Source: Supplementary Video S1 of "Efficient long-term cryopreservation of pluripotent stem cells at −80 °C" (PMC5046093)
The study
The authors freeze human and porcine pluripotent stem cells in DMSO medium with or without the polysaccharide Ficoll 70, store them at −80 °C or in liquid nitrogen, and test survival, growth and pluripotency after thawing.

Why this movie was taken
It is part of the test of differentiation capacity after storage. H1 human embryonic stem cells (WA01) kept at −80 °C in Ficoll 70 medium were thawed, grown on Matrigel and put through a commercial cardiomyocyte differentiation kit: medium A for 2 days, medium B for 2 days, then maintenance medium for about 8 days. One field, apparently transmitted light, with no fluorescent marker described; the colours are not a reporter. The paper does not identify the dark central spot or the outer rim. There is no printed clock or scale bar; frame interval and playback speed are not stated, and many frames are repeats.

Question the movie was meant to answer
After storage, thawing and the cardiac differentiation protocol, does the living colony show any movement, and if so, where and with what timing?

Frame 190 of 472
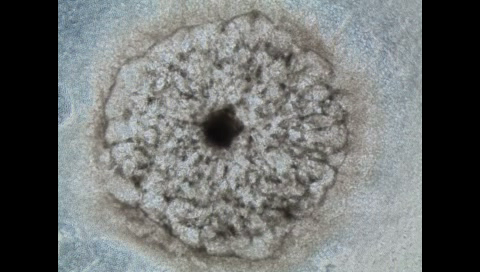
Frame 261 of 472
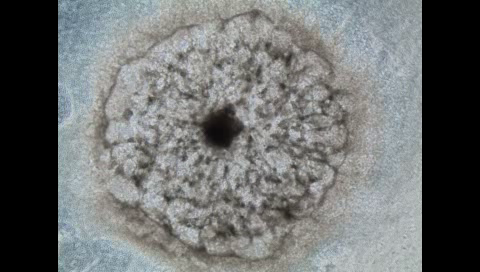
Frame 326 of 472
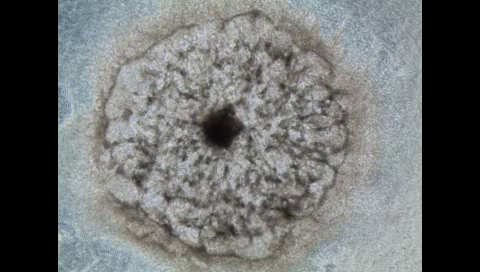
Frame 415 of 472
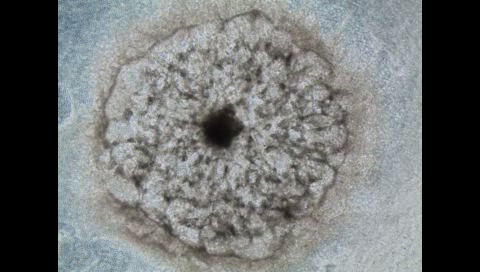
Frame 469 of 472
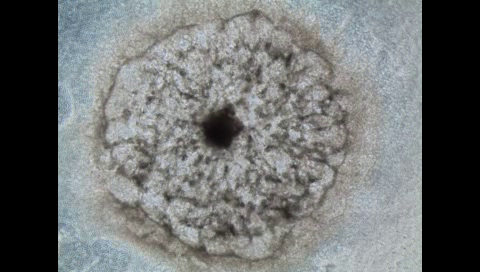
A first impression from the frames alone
The lap time seems to lengthen gradually after the fast stretch. Seen: passes at the groups beside the lobe come about 20 frames apart near frames 273–313, then about 24–28, and finally about 36 (421 to 457). The kymograph at a different site also widens, from roughly 20 to roughly 30 frames. The delay from the lobe's neighbours to the distant margin seems to grow too, from about 8 to roughly 12–19 frames, so the whole circuit stretches and not just one pause. The notes give an average of 26 and call the rhythm uneven, which hides this drift. Established: lap time in re-entry is set by path length and conduction speed, and cooling or fatigue slows conduction. Inference: the wave may be slowing during filming, for example as the dish cools. A one-step playback change would give a jump and not a drift, but uneven frame dropping could imitate one. Times are limited to about 4 frames by held images.

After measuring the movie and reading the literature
Apparent slowing follows the video's uneven clock
A contraction wave circles this heart-cell colony and its laps take more video frames late in the clip, but the clip's clock is visibly uneven, so the slowing more likely comes from the video than from the cells, although a modest real slowing cannot be ruled out.

The test that would settle this, original timestamps, cannot be run: there is one movie of one colony and no stated frame interval.

A single contraction front circles the dark core of the colony, clockwise on screen. The claim is that it gradually slows, perhaps from cooling. I read the wave's position in every held image against a template from the finely sampled opening. Laps average about 22 frames from 242 to 328 and about 29 afterwards, and 8 of 8 reference phases agree. The delay between upper-right and left-lower tissue also grows, over 8 laps (p=0.047); as a share of the lap it shows no significant trend, in only 7 laps.

The lengthening is not clearly gradual. Rate is flat on either side of about frame 330 and late laps run 32, 26, 26, 32 frames. A straight line fits almost as well as a step, so drift is not excluded.

The main problem is that frames do not measure time evenly. The wave advances 15.7 degrees per held image in the opening, then 115, 65 and 49, with a burst to 208. From frame 242 it also jumps between images by 24 to 109 degrees. Contracting and relaxing tissue jump together (rho 0.95 over 21 steps and 0.85 over 34). Simulated images give 0.97 for a shared clock and about zero for an irregular wavefront with steady relaxation. Tissue that is relaxing has no reason to hurry and hesitate with a front elsewhere; a shared clock does that.

What is seen, then, is an uneven clock. That the change near 330 also belongs to it is inferred. Contracting and relaxing steps shrink by the same factor (0.73 and 0.72) and the contracted share of the lap stays at 0.28-0.29, as a clock change predicts; slowing of conduction and twitch in proportion predicts this too.

Some measurements do not fit neatly. Contracting sectors advance about 17% more per step than relaxing ones, which my clock simulation does not reproduce, and the opening itself shows a correlation of 0.63. No splice marks frame 330, and steps are not multiples of one camera interval, so the playback mechanism is unknown.

The passages read and Fig. 4E show spontaneous contraction and TNNT2, without timing; the Supplementary Information was not available. Circulating waves in stem-cell-derived cardiac rings are already known (PMC7070090). Lap times from this file should not be used as physiology; a modest true slowing remains possible at about one in ten.

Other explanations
1. Real slowing by cooling or fatigue, about 12%. For: laps about 30% longer after 330 and a significant overall trend. Against: no trend inside either part, non-monotonic laps, and a clock already seen to be uneven. Proportional slowing under that clock would look the same here.
2. Sudden physiological change near 330 (new path or local delay), about 5%. Against: median sector offsets stay within -9 to +2 deg in 8 of 8 sectors, though spread is wide (interquartile range up to 20 deg).
3. Chance from irregular sampling, about 3%. Against: change-point p=0.009.

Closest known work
Nearest: PMC7070090 (opened, passages): spontaneous re-entrant waves in hiPSC-cardiomyocyte rings, about 2-4 Hz, kept over 89 days; 1 min in room-temperature medium was used to remove waves. Same: self-sustained circulating wave. Differs: moulded rings and timed calcium imaging. Left as new here: nothing established; only an unresolved possibility of slowing in one colony.
PMC7031392 (opened, passages): model of such rings; speed depends on restitution, ring size and wave number.
PMC4452796 (opened, passages): spontaneous re-entry in neonatal rat monolayers with uneven speed along the path.
PMC6004038 (opened, passages): HL1-6 re-entry stable around a fixed core over 10 s recordings.

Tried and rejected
- Fixed camera unit in the phase steps: not significant; whole dropped frames not claimed.
- One slow stretch of the circuit: binned steps show no clear pattern, with only 3-8 steps per bin.
- Mid-hold refresh as predictor: 65.6 v 62.4 deg before 330, 46.5 v 49.9 after.
- Twitch fraction or equal scaling as decisive tests: rejected, since proportional slowing also leaves them fixed.
- Irregular front with steady relaxation: simulated rho -0.01 v real 0.85-0.95.

